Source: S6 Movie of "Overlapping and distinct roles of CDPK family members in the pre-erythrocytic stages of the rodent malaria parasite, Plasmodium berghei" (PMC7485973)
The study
The authors work with the rodent malaria parasite Plasmodium berghei and ask what three calcium-dependent protein kinases (CDPK1, CDPK4, CDPK5) do in sporozoites and liver stages. Each kinase is fused to an auxin-inducible degron (AID) and HA tag in parasites expressing the auxin receptor OsTIR1, so that adding auxin (IAA) is meant to trigger breakdown of the tagged kinase.

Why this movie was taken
It is the IAA-treated sample for CDPK4 in the motility assay; a separate movie shows vehicle-treated sporozoites of the same line. Sporozoites dissected from mosquito salivary glands were incubated with 500 µM IAA for 90 min at room temperature, mixed with BSA, spun onto an optical-bottom 96-well plate and filmed at 37°C on a confocal microscope with a 20X objective. Red is mCherry expressed by the parasites; it marks the sporozoites and does not report kinase level or activity. Single panel. Methods state 90 frames at 1 Hz (the file has 91), so about 90 s. No clock or scale bar is visible.

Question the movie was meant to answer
How do individual sporozoites behave on the substrate after IAA treatment, and do they move?

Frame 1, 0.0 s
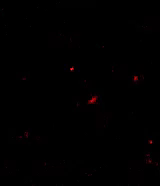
These are salivary-gland sporozoites of *P. berghei*, the crescent-shaped stage a mosquito injects into skin, where each must glide to reach a blood vessel and then the liver. From other work, gliding needs no cilia or change of shape: adhesins of the TRAP family, secreted from micronemes at the front end, grip the substrate, and an actin–myosin motor beneath the plasma membrane drives them rearward, so the cell moves forward, mostly in circles on glass at about 1–2 µm/s (PMC12884444). Calcium signals promote adhesin secretion and motor activity, and calcium-dependent kinases are candidates for relaying them. Here IAA should let OsTIR1 direct CDPK4-AID to the proteasome, testing whether sporozoites still glide when that kinase is depleted; albumin and 37°C supply activating conditions.

At the start, mCherry shows one elongated signal near the middle that could be a single sporozoite or two touching. A few compact bright spots, only about a quarter as long, are too small to be sporozoites lying flat; they could be rounded or upright cells, or debris, and many fainter spots are just as uncertain. The signal is too coarse to tell front from rear. mCherry says nothing about how much CDPK4 remains, and one frame cannot separate gliding cells from attached, immobile or drifting ones; displacement over the coming seconds must do that.

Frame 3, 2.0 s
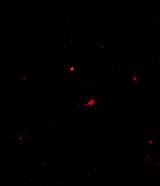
The central sporozoite is the first to look active. Its mCherry signal shifts over both one-second steps, by about a fifth of its visible length in all and along its own axis, and a narrow extension grows from the side it is moving toward. The compact bright spots keep their places, so the stage is not shifting; stuck objects cannot show whether the fluid is flowing.

The movement could be early gliding, with the motor pulling substrate-bound adhesins rearward while the sporozoite advances. It could equally be a cell tipping about an attached region, or one of two touching parasites sliding out from the other. The extension probably shows a slender end emerging or tilting into focus, since a sporozoite's pellicle and microtubules hold its shape and it does not crawl by protrusion. Sustained travel would be needed to call it gliding, and one moving cell says little about CDPK4 without knowing how much kinase it retains.

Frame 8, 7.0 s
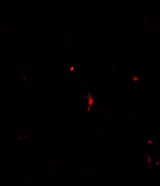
The central sporozoite is turning in place rather than travelling, which weakens the earlier idea that it was starting to glide. Its long axis swings by about 50°, mostly between 2 and 4 s and again between 6 and 7 s, with little change between. Its two ends sweep round in the same rotational sense while the brightest part of the body barely moves, and the narrow extension swings with it, so that is probably one end of the cell.

A glider on a circular path would carry its whole body forward as it turned. This looks more like a cell held at one adhesion site near its middle, with motor force, fluid flow or thermal motion rotating it. Other work describes waving sporozoites, which attach at one end and swing the body around (PMC8557484); a hold near the middle would be a variant of that. Two touching cells remain possible.

The compact bright spots hold position, as stuck cells or debris would. Nothing shows sustained gliding yet, but seven seconds cannot tie that to CDPK4 loss.

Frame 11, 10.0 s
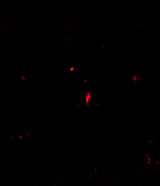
The central sporozoite has largely stopped swinging, and its body now shifts slightly along its own length. From 7 to 10 s the long axis stays close to its new direction, while the brightest region moves toward one end and a little sideways, about a fifth of the cell's length in all. This departs from the earlier picture of a fixed site near the middle: that contact has probably loosened or moved.

The trailing end draws in, but the leading end barely advances, so the mCherry signal shortens. A gliding cell should carry both ends forward, so this looks more like a sporozoite tilting one end off the substrate or rolling about its curved axis while attached at the other. A short, slow motor-driven slip remains possible, as do two touching cells.

The compact bright spots keep their places; their dimming and brightening is within the flicker. One restless cell shows neither sustained gliding nor what losing CDPK4 does.

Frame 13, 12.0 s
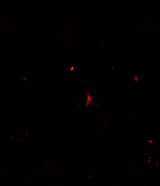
The central sporozoite stays where it is but is probably changing its posture again, with its middle held near the substrate. Over two seconds its mCherry signal fades toward both ends, most clearly in the lower limb that was bright at 10 s, while the mid-body stays bright and a small bulge appears on one flank at 11 s and persists at 12 s. Faint signal still fills the earlier outline, so the cell has not moved away.

A stiff, crescent-shaped cell rolling about its long axis, or lifting its ends out of focus, could produce this, as could the start of another turn. Fading at both ends fits the one-end tilt suggested at 10 s less well and makes a contact near the middle plausible again. A second, touching parasite could also explain the bulge.

The compact bright neighbour does not move. A spot in the far group brightens in place, more likely by shifting in focus than by making mCherry this fast. No cell has yet glided.

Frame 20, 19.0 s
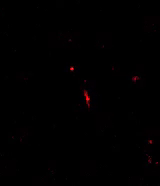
The central sporozoite pivots again about its middle and still does not travel, which strengthens the case for a contact near mid-body. By 14 to 16 s its faded ends are visible again, so the dimming at 12 s was the ends leaving focus or the cell rolling, not the cell shortening. At 14 s both ends lie to one side and the mid-body bows to the other. The bulge is therefore probably the convex flank of one crescent-shaped cell, making a second parasite less likely.

Mostly between 16 and 17 s, the two ends swing in opposite directions, tilting the axis by roughly 20°, while the bright middle shifts only slightly. The tilt then holds, with a little more by 19 s. A turn this small could be thermal rocking of a loosely tethered cell; motor force pulling on one adhesion could also produce it.

The compact bright spots stay in place. No cell has glided, but this cannot yet be credited to CDPK4 loss.

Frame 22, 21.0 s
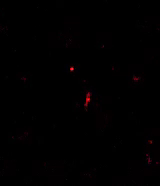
The central sporozoite reverses its swing, still without travelling. Its axis turns back by roughly 25° over two seconds, about half in each, with one end moving to one side and the opposite end to the other. This undoes the tilt of 16-19 s and carries slightly past where that tilt began. The bright middle shifts by far less than a cell length. At 20 s both ends again trail to one side of a mid-body that bows toward the same flank as at 14 s, which supports a single curved cell over two touching parasites.

The small drift along the body, about a twentieth of its length, is too slight to count as gliding. Swings that pause and then reverse suggest a contact near mid-body that holds the cell but allows it to turn. The motor could be pulling on that contact without adhesions forming and releasing along the body, but reversal is also what passive rocking of a tethered cell would give.

The compact bright spots stay in place.

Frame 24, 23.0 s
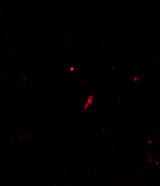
The central sporozoite keeps turning in place, in the same direction as at 21 s. Its axis tilts by about another 15° in two seconds, its two ends moving to opposite sides, while the bright mid-body shifts by only about a tenth of the cell's length. The half toward the bright compact neighbour shifts more than the far tip does. The contact may therefore lie slightly off mid-body, toward that far end, although fading of the near tip makes this uncertain.

At 22 s the cell appears kinked, with its two limbs meeting at an angle. By 23 s it looks straighter, with a thicker near half and a thin, brighter far limb. Because the sporozoite's cytoskeleton is stiff, this more likely reflects a curved cell rolling or tilting through focus than true bending. Motor force on a persistent adhesion, or passive rocking of a tethered cell, could drive it.

The compact bright spots stay in place, changing only in brightness within the flicker. Movement without progress continues, but its link to CDPK4 loss remains untested here.

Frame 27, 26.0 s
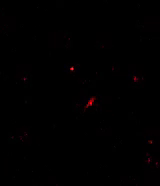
The central sporozoite turns by roughly another 10-15°, still without travelling and still in the direction it has followed since 19 s. At 24 and 25 s it again looks bowed, its two limbs meeting at an angle with the brightest mCherry near the bend. Between 25 and 26 s the half toward the bright compact neighbour swings sideways and the cell looks straighter. The far tip ends almost where it began, which favours a contact beyond mid-body toward that end, though the faintness of both tips limits this.

The repeated change from bowed to straight fits a rigid, curved cell rolling or tilting as it pivots better than real bending. The bright region moves toward the far end and then partly returns, so this is rocking, not the steady advance of adhesions cycling along a gliding cell. Motor pulling and passive motion both remain possible.

The compact bright spots stay in place, their brightness changes no larger than the flicker.

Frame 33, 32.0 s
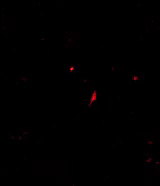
The central sporozoite may be starting to travel: after turning back in place, its body shifts along its own length. From 26 to 30 s it swings by roughly 15°, opposite to the long turn of 19-26 s, its two ends moving to opposite sides while the bright mid-body shifts by only about a tenth of the cell's length. Between 30 and 32 s the bright region then advances by about a fifth of the cell's length toward the end nearer the compact neighbour. The trailing end follows by a similar amount, and the leading tip gains less.

The contact near mid-body has therefore probably loosened or moved. A short, motor-driven slip, with adhesions drawn rearward, would fit better here than at 10 s because both ends now appear to advance. However, the leading tip was already faintly visible ahead at 29 s, so a tilt or roll through focus could exaggerate the step; the thicker leading half at 32 s suggests some rolling.

The compact bright spots stay put, so the stage is not moving, but they cannot exclude flow pushing a loosely held cell. Two seconds is too short to call gliding, and residual CDPK4 is unknown.

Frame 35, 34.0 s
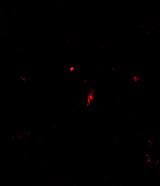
The central sporozoite does not carry on travelling, so the advance seen at 32 s now looks more like a shift or roll of a loosely held cell than the start of gliding. From 32 to 34 s its body moves sideways by about 15% of its length, and its axis ends within a few degrees of where it began. The end nearer the compact neighbour shifts first, then the mid-body and opposite end follow. A gliding cell is driven along its long axis, so this sideways step argues against coordinated motor-driven travel.

The half that led at 32 s thins and fades, while mCherry concentrates near mid-body. At 33 s the mid-body still bulges on the convex flank seen since 14 s; by 34 s the bow is almost gone and the cell looks straight. A rigid crescent does this when it rolls until its curve points out of the substrate plane. The mid-body contact is probably loose or shifting, letting the cell be displaced passively or by uneven motor pulling.

The compact bright spots keep their places, so this is not stage drift; flow past a tethered cell remains possible.

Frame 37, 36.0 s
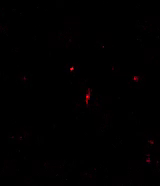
The central sporozoite is rolling over: its mid-body now bows toward the flank opposite to the one that bulged up to 33 s. At 35 s both ends lag on what had been the convex side; by 36 s the bow is shallower but has not switched back. The axis turns by only about 10° meanwhile, so the crescent cannot have swapped sides by swinging round in the plane. A rigid, curved cell rolling about its long axis, through the nearly straight view at 34 s, explains it.

The cell is also carried sideways. The mid-body and near half move by roughly 15-20% of its length, while the far tip ends almost where it started. This fits the off-centre contact suggested at 23 and 26 s better than a fixed mid-body anchor, although the far tip is faint by 36 s.

Nothing advances along the long axis, so coordinated gliding remains unlikely. To roll this far the cell must be held by a small or weak contact; uneven motor pulling, flow or passive motion could each turn it.

The compact bright spots hold their places, and the brief brightening in the far group is probably flicker or a focus change.

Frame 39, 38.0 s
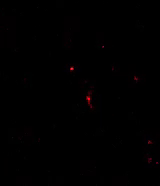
The central sporozoite settles with its convex flank on the opposite side from before, so it has rolled about half a turn around its long axis since 33 s. By 37 s both ends lie clearly to one side of a bowed mid-body, and at 38 s they still do. Its axis tilts by about 15°, far too little to reverse a crescent by turning in the plane. Most of the far limb's sideways shift, about a fifth of the cell's length, comes by 37 s; at 38 s the near half dims. The brightest mCherry moves by only about a tenth of the cell's length.

Sporozoites are chiral cells with distinct dorsal and ventral sides and usually circle counterclockwise (PMC12884444). A half roll would turn the face that lay on the substrate away from it. That suggests a small tether near the middle instead of an adhesive strip along the belly, and such a hold gives the motor little to push against. The far limb's swing is partly this roll, so it does not by itself exclude an off-centre anchor.

Passive motion and uneven motor pulling are equally possible causes. The compact bright spots hold their places, changing only within the flicker.

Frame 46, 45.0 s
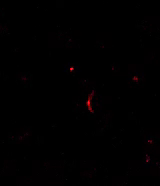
The central sporozoite stops its large swings and now lies as a clearer crescent, with both ends on the same side of its bowed mid-body, as expected for a single curved cell lying on its flank. The convex side is still the new one, so the roll of 33-38 s was lasting. In other work, gliding sporozoites lie this way, but attached, non-gliding ones can too.

From 40 s onward it also creeps along its own axis, away from the compact neighbour. Its whole body shifts by about a quarter of its length by 45 s, while its axis changes little. The near tip follows less clearly because it fades in and out. This is opposite to the step at 32 s and very slow: a vehicle-treated sporozoite of the same line, in the companion movie, advances about one body length between successive frames, roughly twenty times further. Weak motor-driven slipping, passive sliding on a loose contact, or rolling could explain it. Absolute speed is unsafe, because that glider would move at about 11 µm/s, well above the known 1–2 µm/s, if frames really are one second apart.

The compact bright spots stay put; one in the far group changes outline, but inconsistently enough to be flicker. Sustained gliding is still absent.

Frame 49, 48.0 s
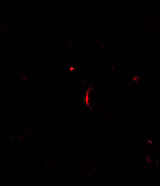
The central sporozoite reverses and slides back along its own axis toward the compact neighbour, undoing the whole creep noted at 45 s. Its near end first swings toward the convex side by 47 s and is back by 48 s. Meanwhile the far end draws in from 46 s, and the near end follows by 48 s. The body moves by nearly 30% of its length between 46 and 48 s and returns to where it lay at 40 s, and the crescent outline is kept, so this is a real shift more than a focus effect. For a 10-12 µm cell, that is about 3 µm.

Productive gliding runs one way, front end first. Reversing over a short stretch recalls "patch gliding", in which sporozoites shuttle back and forth over a single adhesion. In other work that is typical of haemolymph sporozoites and peaks faster than productive gliding (PMC8557484). These are salivary-gland cells, and even this step covers about a seventh of a body length per frame, against about a whole one for the vehicle-treated glider. The reading is therefore weak, and passive slipping on a loose tether is at least as likely.

The compact bright spots stay in place.

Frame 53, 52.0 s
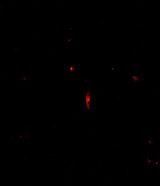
The central sporozoite stops sliding and rolls about its long axis over a contact near mid-body. It first slips back by about a tenth of its length at 49 s. The crescent seen at 48 s, with both ends on one side, is largely lost by 50 s as the outline straightens. A small bulge on the convex flank at 49 s gives way at 50-51 s to one on the opposite flank, the side that was convex before 34 s, and by 52 s the body looks broader and slightly shorter. The brightest mCherry makes no further progress in either direction.

A rigid crescent turning its curve out of the substrate plane would look straighter and carry its ends out of focus without bending. Because no clear bow forms on the far side, this is nearer a quarter turn than another half roll. The patch-gliding reading at 48 s gains no support, since no further back-and-forth run follows. The motor could be twisting the cell on one adhesion, or a loose tether may let it roll passively.

The compact bright spots stay in place; brightness changes in the far group are within the flicker.

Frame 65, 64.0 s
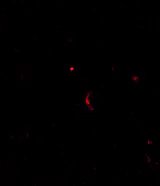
The central sporozoite rolls back onto its flank and rocks over a contact near mid-body, without travelling. By 54-56 s both ends again lie to one side of a bowed body, convex on the same flank as at 48 s, so the quarter roll at 50-53 s was reversed, not completed. At 57 s the axis tilts by about 10-13°, the near end swinging toward the concave side. Within the next second it swings the other way by 20° or more, carrying the far end toward the concave side, and by 60 s it is back near its starting direction. The cell looks straighter at 62 s and more sharply curved and shorter at 64 s, probably as it rolls again.

The brightest mid-body shifts by no more than about a tenth of the cell's length over 12 s, which strengthens the mid-body contact and gives no support to renewed patch gliding. Swings that cancel out fit passive rocking on a tether, but motor force pulling on one unreleased adhesion could also produce them.

The compact bright spots stay in place; those that briefly brighten and fade are within the flicker.

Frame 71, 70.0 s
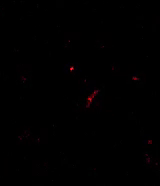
The central sporozoite makes its largest turn for some time, still without travelling. Its axis turns about 40° in six seconds, mostly at 64-67 s with a smaller step at 68-70 s. The near half swings toward the concave side first; the far end later moves the opposite way. The bright mid-body shifts by about 15-20% of the cell's length, mostly sideways, so the contact near mid-body probably persists but is loose.

The clear crescent at 64 s looks straighter by 70 s, with kinked outlines on the way and the convex flank unchanged, so this rigid cell is probably rolling as it pivots.

Unlike the swings at 56-60 s, this turn has not been undone by 70 s. That alone does not favour the motor: over the movie so far the cell has typically turned by about 20° in six seconds, close to a rough estimate for a free rod of this size if frames are one second apart, and 40° is the largest of many such swings. Passive turning, flow, and motor force twisting the cell on one adhesion all remain possible.

The compact bright spots stay in place, so the stage has not moved.

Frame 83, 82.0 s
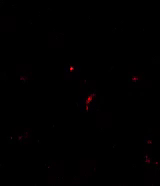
The central sporozoite keeps swinging and rolling over its loose contact and still does not travel. Its axis holds until about 75 s, turns back by roughly 20° by 79-81 s, then reverses again, so at 82 s it lies within about 10° of where it was at 70 s. Between 74 and 76 s the faint far limb becomes bright and the signal lengthens toward the end away from the compact neighbour, while the near tip retreats much less. This is probably that limb returning to focus with only a small slip, about a tenth of the cell's length.

At 78 s both ends lie to one side of a clear bend, with the convex flank still as at 64 s. By 80-82 s the crescent dims and the near tip draws in, as expected for a rigid, curved cell rolling or tilting through focus.

The repeated change of direction, with no lasting displacement, fits a cell on a loose tether moved passively or by unsteady motor force. The slip is too small to revive patch gliding.

The compact bright spots stay in place, so no visible cell glides; the role of CDPK4 still rests on comparison with controls.

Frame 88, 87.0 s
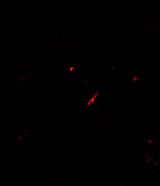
The central sporozoite rolls again over its loose contact and still does not travel. The bend seen at 82 s, with both ends on one side, opens out by 85 s, and at 87 s the cell is a thin, nearly straight rod. A rigid crescent would look like this with its curve turned out of the substrate plane. Any bow left at 86-87 s lies faintly on the opposite flank, so the roll has probably passed edge-on. The far tip draws in mainly between 84 and 87 s, but the near tip makes no steady advance.

The brightest mid-body ends displaced mostly sideways, by about a seventh of the cell's length, while the axis turns by about 15°. Gliding would carry the whole cell along its axis, so this suggests a contact that yields without adhesions cycling along the body. Weak motor pulling, flow and passive movement on a tether remain equally plausible.

The compact bright spots hold their places, so the stage is not moving. The absence of gliding persists, but this movie alone cannot tie it to CDPK4 loss.

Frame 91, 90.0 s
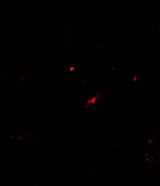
The central sporozoite ends the movie still held over its loose mid-body contact, rocking instead of gliding. From 87 to 90 s its brightest region shifts by only about a twentieth of the cell's length and one tip stays almost fixed. The opposite limb reaches out briefly at 88 s and draws back by 89 s. By 90 s the axis has tilted about 15° and that limb is faint, while the mid-body looks thicker, with at most a shallow bow on the flank opposite to that of 37-85 s. A rigid crescent rolling and lifting that limb out of focus would explain this without bending or travel.

Over about 90 s this cell swung, rolled and slipped in both directions, but no lasting run of whole-cell travel followed. Attachment without an ordered front-to-rear cycle of adhesion and release is a plausible cause; whether the motor drove any of these movements remains unresolved. The compact bright spots kept their places.

The contrast with the companion movie is plain: there, a vehicle-treated sporozoite of the same line circles throughout. Failed gliding here is consistent with CDPK4 being needed, but one cell proves little. In another line filmed in albumin at 37°C, only about 44% of untreated salivary-gland sporozoites glided in circles (PMC10047546), and kinase loss is not measured here.

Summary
A salivary-gland sporozoite glides when surface adhesins grip the substrate and an actin–myosin motor pulls them rearward. Adhesion must form at the front and release at the back. Calcium-dependent kinases such as CDPK4 are candidates for linking calcium signals to these steps; earlier work reported that CDPK4 supports efficient sporozoite gliding (cited in PMC6185908).

In this IAA-treated sample, one central sporozoite kept moving without getting anywhere. Its axis swung one way (2-19 s), back (19-26 s), forward again (26-38 s) and back (64-70 s), with shorter reversals between. It also rolled over: its convex flank lay on one side until 33 s, disappeared at 34 s and lay on the other side from 35 to 85 s, apart from a near-straight spell at 50-53 s. By 86-90 s it was almost straight again. Short slips along its axis did not last: one toward the compact neighbour at 30-32 s, one the opposite way at 40-46 s, and a return at 46-48 s that cancelled it. By 90 s its axis and position matched those at 0 s. Compact bright spots stayed in place, which excludes stage drift but not flow. A loose, small tether without ordered adhesion turnover is the probable explanation.

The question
After IAA treatment, one sporozoite visibly moves: it pivots, rolls and slips around a roughly fixed place, its centre staying within about a third of a body length in any direction. Nothing shows sustained gliding. The frames at 0, 19, 26, 45, 70 and 90 s show the changing posture without lasting travel.

The companion movies supply a contrast. A vehicle-treated sporozoite of this line circles throughout, advancing about a body length per frame, and an IAA-treated OsTIR1 sporozoite without the degron tag also circles, so IAA alone does not stop gliding in that cell. The compact spots here are less than a quarter of a cell length across, and similar ones sit still in the vehicle movie. They may be rounded or upright cells or debris, and should not be counted as non-gliding sporozoites. This leaves one cell per condition. Attributing its failure to CDPK4 loss still needs counts over many cells and a measurement of the tagged kinase.

Times assume one frame per second. The companion gliders would then move at about 11 µm/s, several times the known 1–2 µm/s, so the true interval may be longer. The order of events is unaffected; absolute speeds are not reliable.

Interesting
1. The half roll at 33-38 s changes which face of the cell meets the substrate, while the axis turns by only about 25°. A firm adhesion along one face should prevent this, so the hold is probably a small tether. Confidence is high for the change of flank and moderate for the tether. Fast z-stacks would show the roll directly.

2. The pivot may lie off-centre. The point of the body that moves least is about a fifth of the cell's length from the centre, toward the far end, both before and after the roll, but it is only slightly steadier than the centre. Confidence is moderate to low. Interference reflection or TIRF imaging, with an apical marker, would locate the contact and show which end it is nearer.

3. The slip and return at 40-48 s could be weak patch gliding or passive sliding on a tether. Patch gliding is usually fast and typical of haemolymph sporozoites (PMC8557484), which counts against it here. Confidence is low. Cytochalasin D, faster imaging and many tracks would test whether actin is needed.

